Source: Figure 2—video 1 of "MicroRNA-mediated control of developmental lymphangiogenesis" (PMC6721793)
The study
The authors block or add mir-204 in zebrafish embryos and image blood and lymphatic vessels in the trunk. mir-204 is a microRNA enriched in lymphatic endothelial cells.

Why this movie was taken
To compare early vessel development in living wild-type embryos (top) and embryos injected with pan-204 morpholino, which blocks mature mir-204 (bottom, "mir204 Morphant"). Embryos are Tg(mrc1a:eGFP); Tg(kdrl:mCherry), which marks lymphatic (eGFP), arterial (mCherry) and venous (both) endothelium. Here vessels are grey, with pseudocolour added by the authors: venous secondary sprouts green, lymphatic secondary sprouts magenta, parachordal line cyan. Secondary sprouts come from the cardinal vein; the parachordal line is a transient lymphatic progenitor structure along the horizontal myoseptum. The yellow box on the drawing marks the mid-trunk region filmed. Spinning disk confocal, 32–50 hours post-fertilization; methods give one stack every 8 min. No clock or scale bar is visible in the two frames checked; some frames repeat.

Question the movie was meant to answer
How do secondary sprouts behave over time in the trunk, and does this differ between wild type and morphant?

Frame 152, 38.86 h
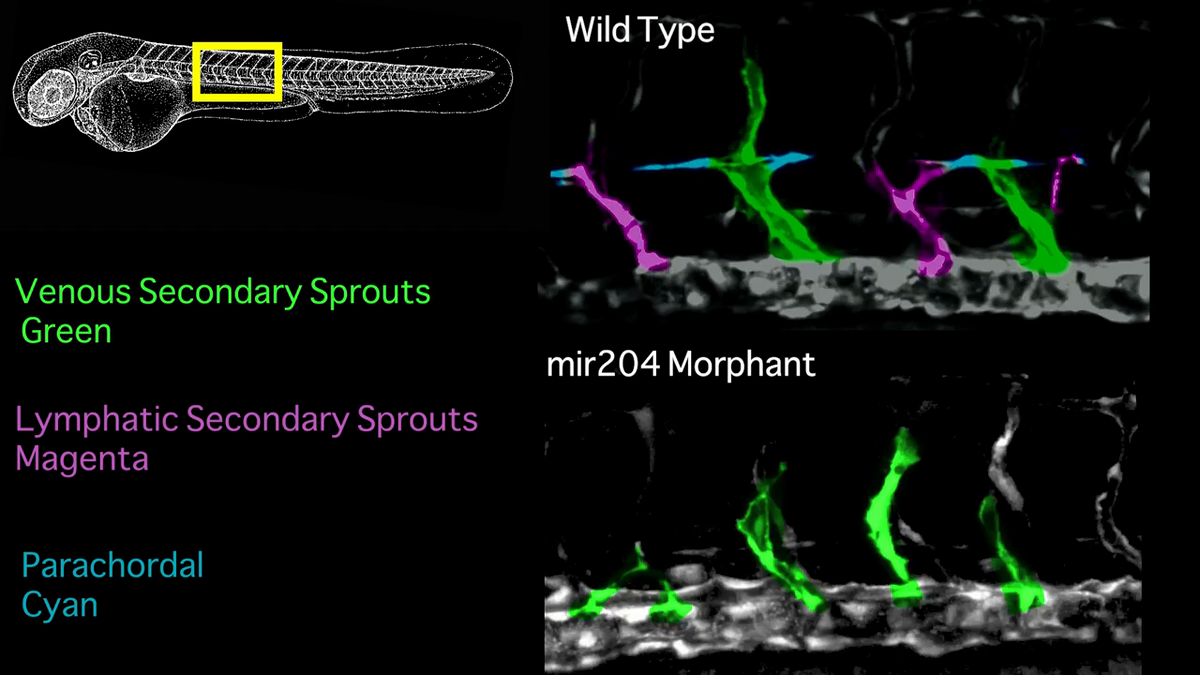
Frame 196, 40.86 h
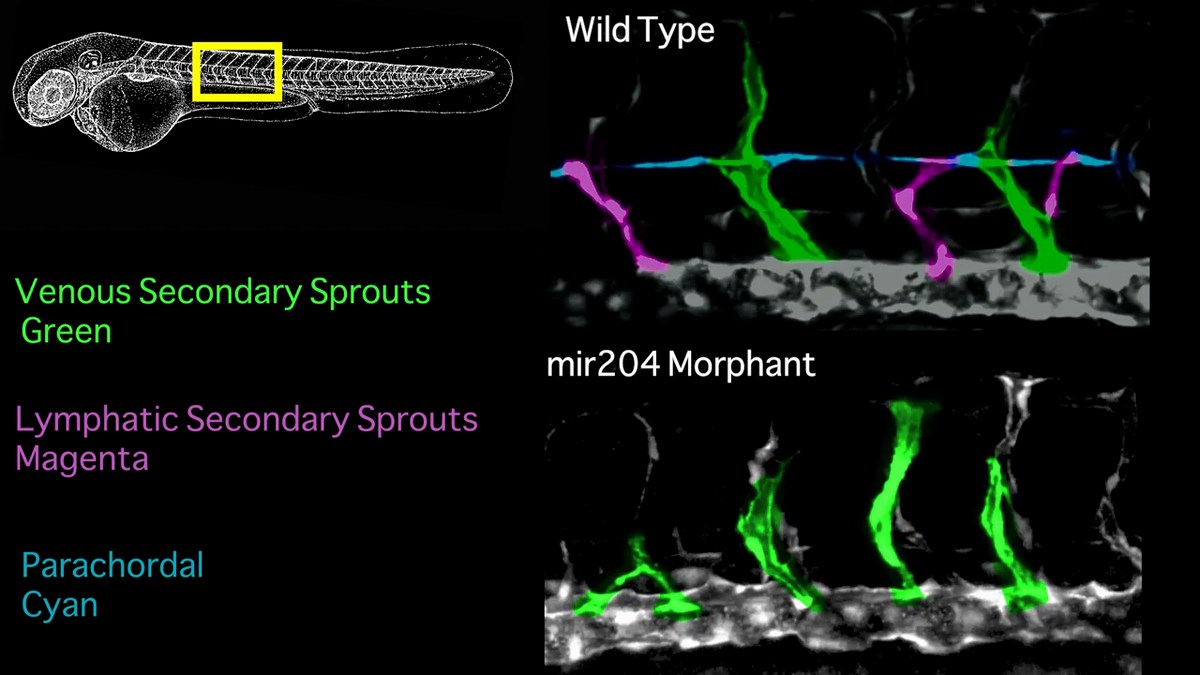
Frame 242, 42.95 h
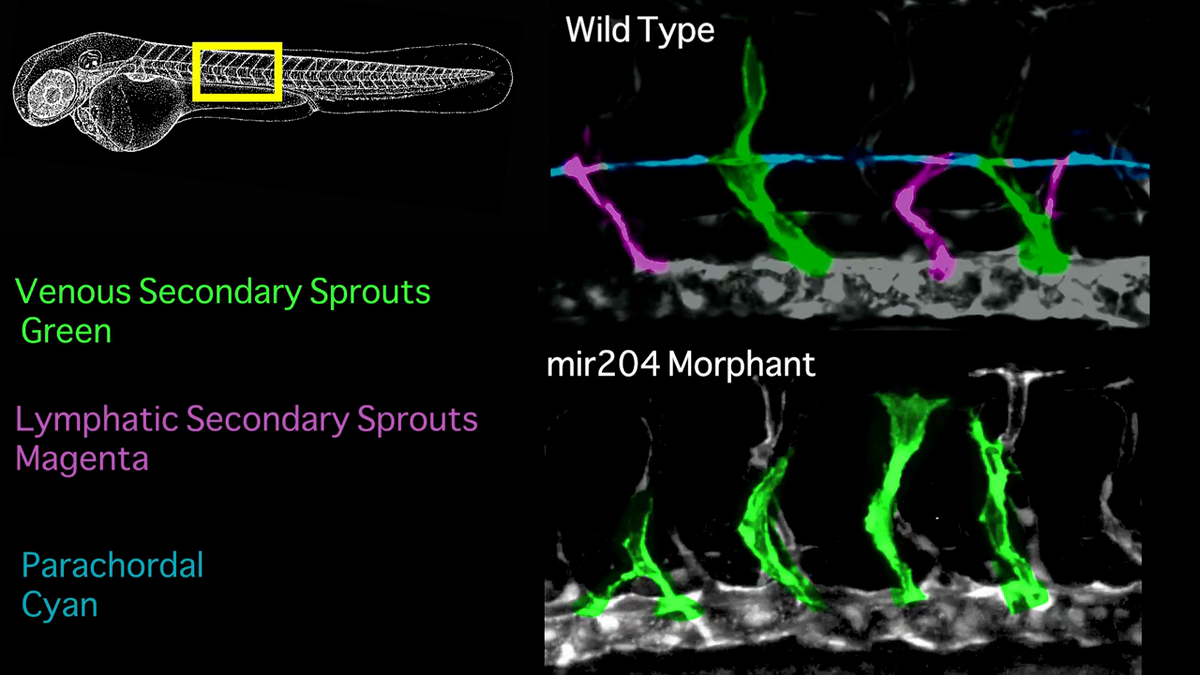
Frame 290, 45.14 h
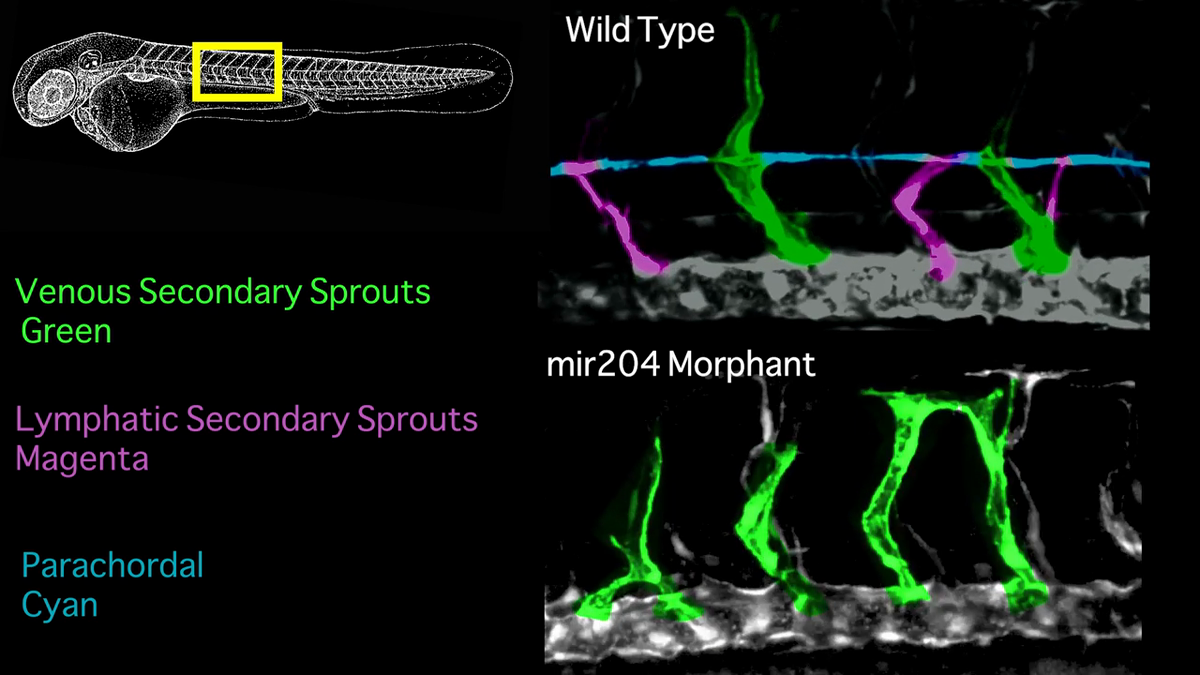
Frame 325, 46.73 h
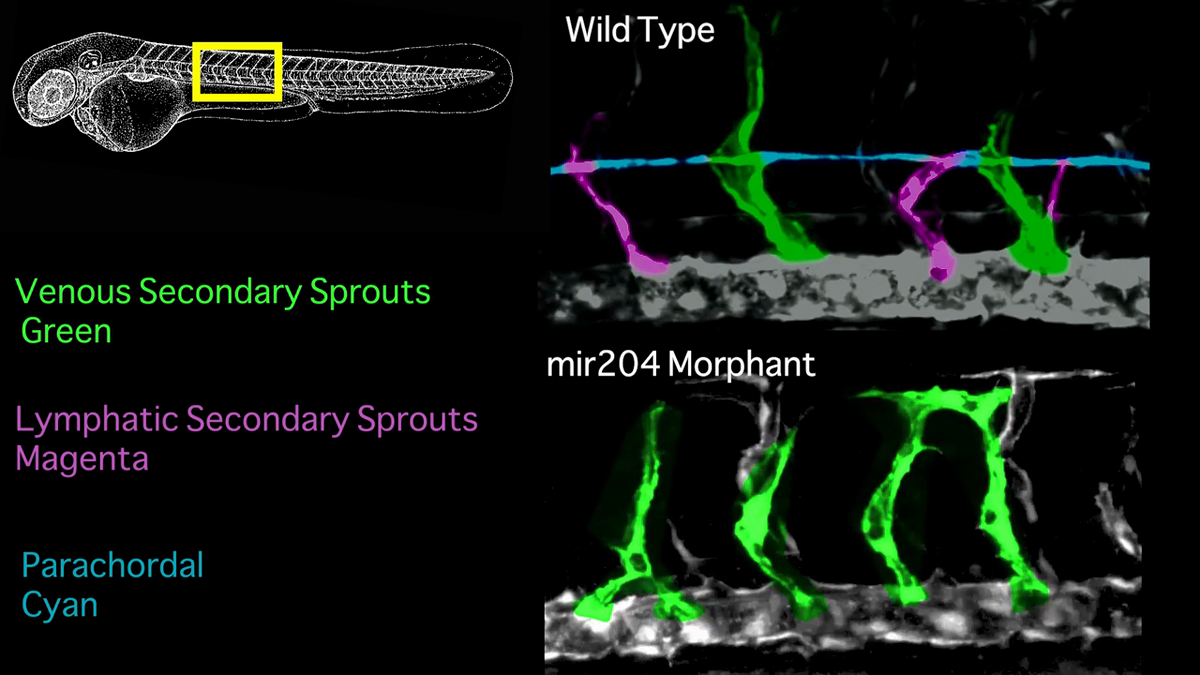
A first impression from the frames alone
Strands read as arterial roots seem to reach the vein, so some could be unannotated vein-derived sprouts. Seen: thin unmarked strands beside the marked sprouts run obliquely down to the bright vein roof at some times (about 38 h beside the tallest sprout, about 46.4 h beside the climbing one), and the vein roof is drawn into small peaks near some of them. Established: an intersegmental artery roots in the dorsal aorta, which lies between vein and notochord, so its root should stop above the vein. Inference: strands ending on the vein could be failed or retracting secondary sprouts, including lymphatic ones, rather than disconnecting arteries. That would change the notes' arterial-to-venous reading and would mean that lymphatic-type sprouts form but collapse. Overlap in projection, aortic tissue within the bright band, or vessels of the other body side could give the same picture.

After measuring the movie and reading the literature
Unmarked strands reach the vein; origin unresolved
In one fish embryo with mir-204 blocked, thin uncoloured strands beside the coloured sprouts intermittently reach the main vein, and in at least one segment a spur on the vein was there first, but the movie cannot tell leftover artery roots from small failed vein or lymphatic sprouts.

The deciding test cannot be made on this file: the strands are rendered grey and flattened, so neither reporter nor depth is available. What follows concerns one morphant embryo.

Secondary sprouts leave the cardinal vein and often join a primary intersegmental artery. For some hours that vessel has an aortic and a venous root, and then loses one (PMC6737902). The reader asked whether the uncoloured strands beside the green sprouts are such aortic roots, given that some end on the vein.

They do reach it, intermittently: in 5 of 5 segments, in 7 to 43 of 132 distinct frames, and in none of three gap windows. One segment, the climbing sprout, is inflated by a bright blob on the vein. A vessel with no coloured sprout also bridges, so contact alone does not prove venous origin.

Three observations separate the possibilities. First, beside the arch sprout the strand is the primary vessel itself, visible before the sprout climbs past it. That one is arterial by history. Second, beside the tallest sprout a spur stands on the vein from frame 52, a separate strand appears at 115, and they meet at 130-136. Spur-first order held in 3 of 5 segments but was clean only there; one segment was tied and one reversed. Beside the arch a later spur rises, joins, breaks and rejoins. Third, beside the tallest, second and climbing sprouts the strand becomes visible only around frames 115, 100 and 190, so I cannot trace it to an earlier arterial root. Horizontal feet on the aortic line favour an aortic root in three of five segments and not in two, and the bare aortic wall can give the same signal.

The paper's two-colour still at 2 dpf is informative. In a mir-204-1 mutant with MO2, red roots stop on the aortic roof in segments 3 and 6, as the reader assumed. Beside the third vessel, a red artery, a thin green strand rises from a peak on the vein. It resembles the movie's strands and supports the reader's alternative, in 1 of 6 segments of another embryo. Another segment has a red-orange root running over the aorta to the vein, which supports projection.

So the interpretation is partly supported. A mixture of remnant arterial roots and small vein spurs is most likely (45%), but wholly vein-derived failed sprouts (22%), projection (18%) and the other body side (15%) remain. Wild type also grows late spurs, so no mir-204 effect is claimed. Abortive vein protrusions toward arteries are known in grb2b mutants. What is left as new is one clean sequence of an uncoloured spur beside a full sprout. The original two-channel stacks would settle it.

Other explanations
1) Some strands are small vein-derived sprouts throughout, possibly lymphatic-type, that fail (about 22%). For: green, weakly red or non-red vein-rooted strand beside a red artery in 1 of 6 segments of a mir-204-1 mutant + MO2 embryo at 2 dpf; spur-first order in A. Against: D and E strands pre-exist as ISVs; a different embryo and knockdown; one segment.
2) Arterial roots only, contact with the vein being projected aortic wall (about 18%). For: E bridges without a marked sprout in 10 of 132 frames; segment 1 of the 2 dpf still has a red-orange root crossing the aorta to the vein. Against: A's early vein spur with a gap above. E may itself carry an unmarked sprout (double strand from frame 151).
3) Other body side (about 15%). For: the authors' 2 and 3 dpf stills show parachordal lines at two heights, which suggests that both sides are in the projection. Against: D's strand belongs to its own segment's ISV.
4) Noise or splicing: rejected; gap windows 0 of 132.

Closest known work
Nearest: PMC8205915 (opened): in grb2b mutants a vein cell emerges, reaches toward an arterial ISV and fails to form vein or lymphatic; 39.1% of mutant positions had only reduced sprouting. Same: abortive vein spur touching an ISV. Differs: gene, and the full sprout is usually missing there, whereas here a full sprout stands beside the spur.
PMC6737902 (passages opened): normal three-way aorta-ISV-vein connections, with the aortic root regressing in future veins; at least 77.5% of future arteries are transiently connected. Same: double roots. Differs: no second spur.
PMC7904002 (passages opened): vash1 knockdown prolongs these connections (12.4 vs 8.9 h).
PMC6721793: source paper.
Left as new: only the sequence in 1 clean segment (A), supported by D, of an uncoloured vein spur beside a full sprout in a mir-204 morphant.

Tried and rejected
Two scripts failed (memory; no output) and were rerun (11, 28). Reporter separation by tint failed. The aortic-foot test was mixed: 3 of 5 segments favour the line, and it lacks a strand-free null. The order test was mixed: 3 of 5 spur first, one tied, one strand first, one clean. "Reaches the vein" as proof of venous origin rejected: unmarked E also bridges. Morphant-specificity rejected: wild type bridges at 0.04 (threshold 20) to 0.11 (threshold 12) of frames at x 885-910, confined at threshold 20 to after frame 300, and two spurs rise late there (y 258 to ~238 and 253 to 225). Display scaling and colouring differ between panels and there is one embryo per condition, so rates were not compared. My first version called most upper strands arterial roots; the 2 dpf still and late onset in A, B and C made me lower that.

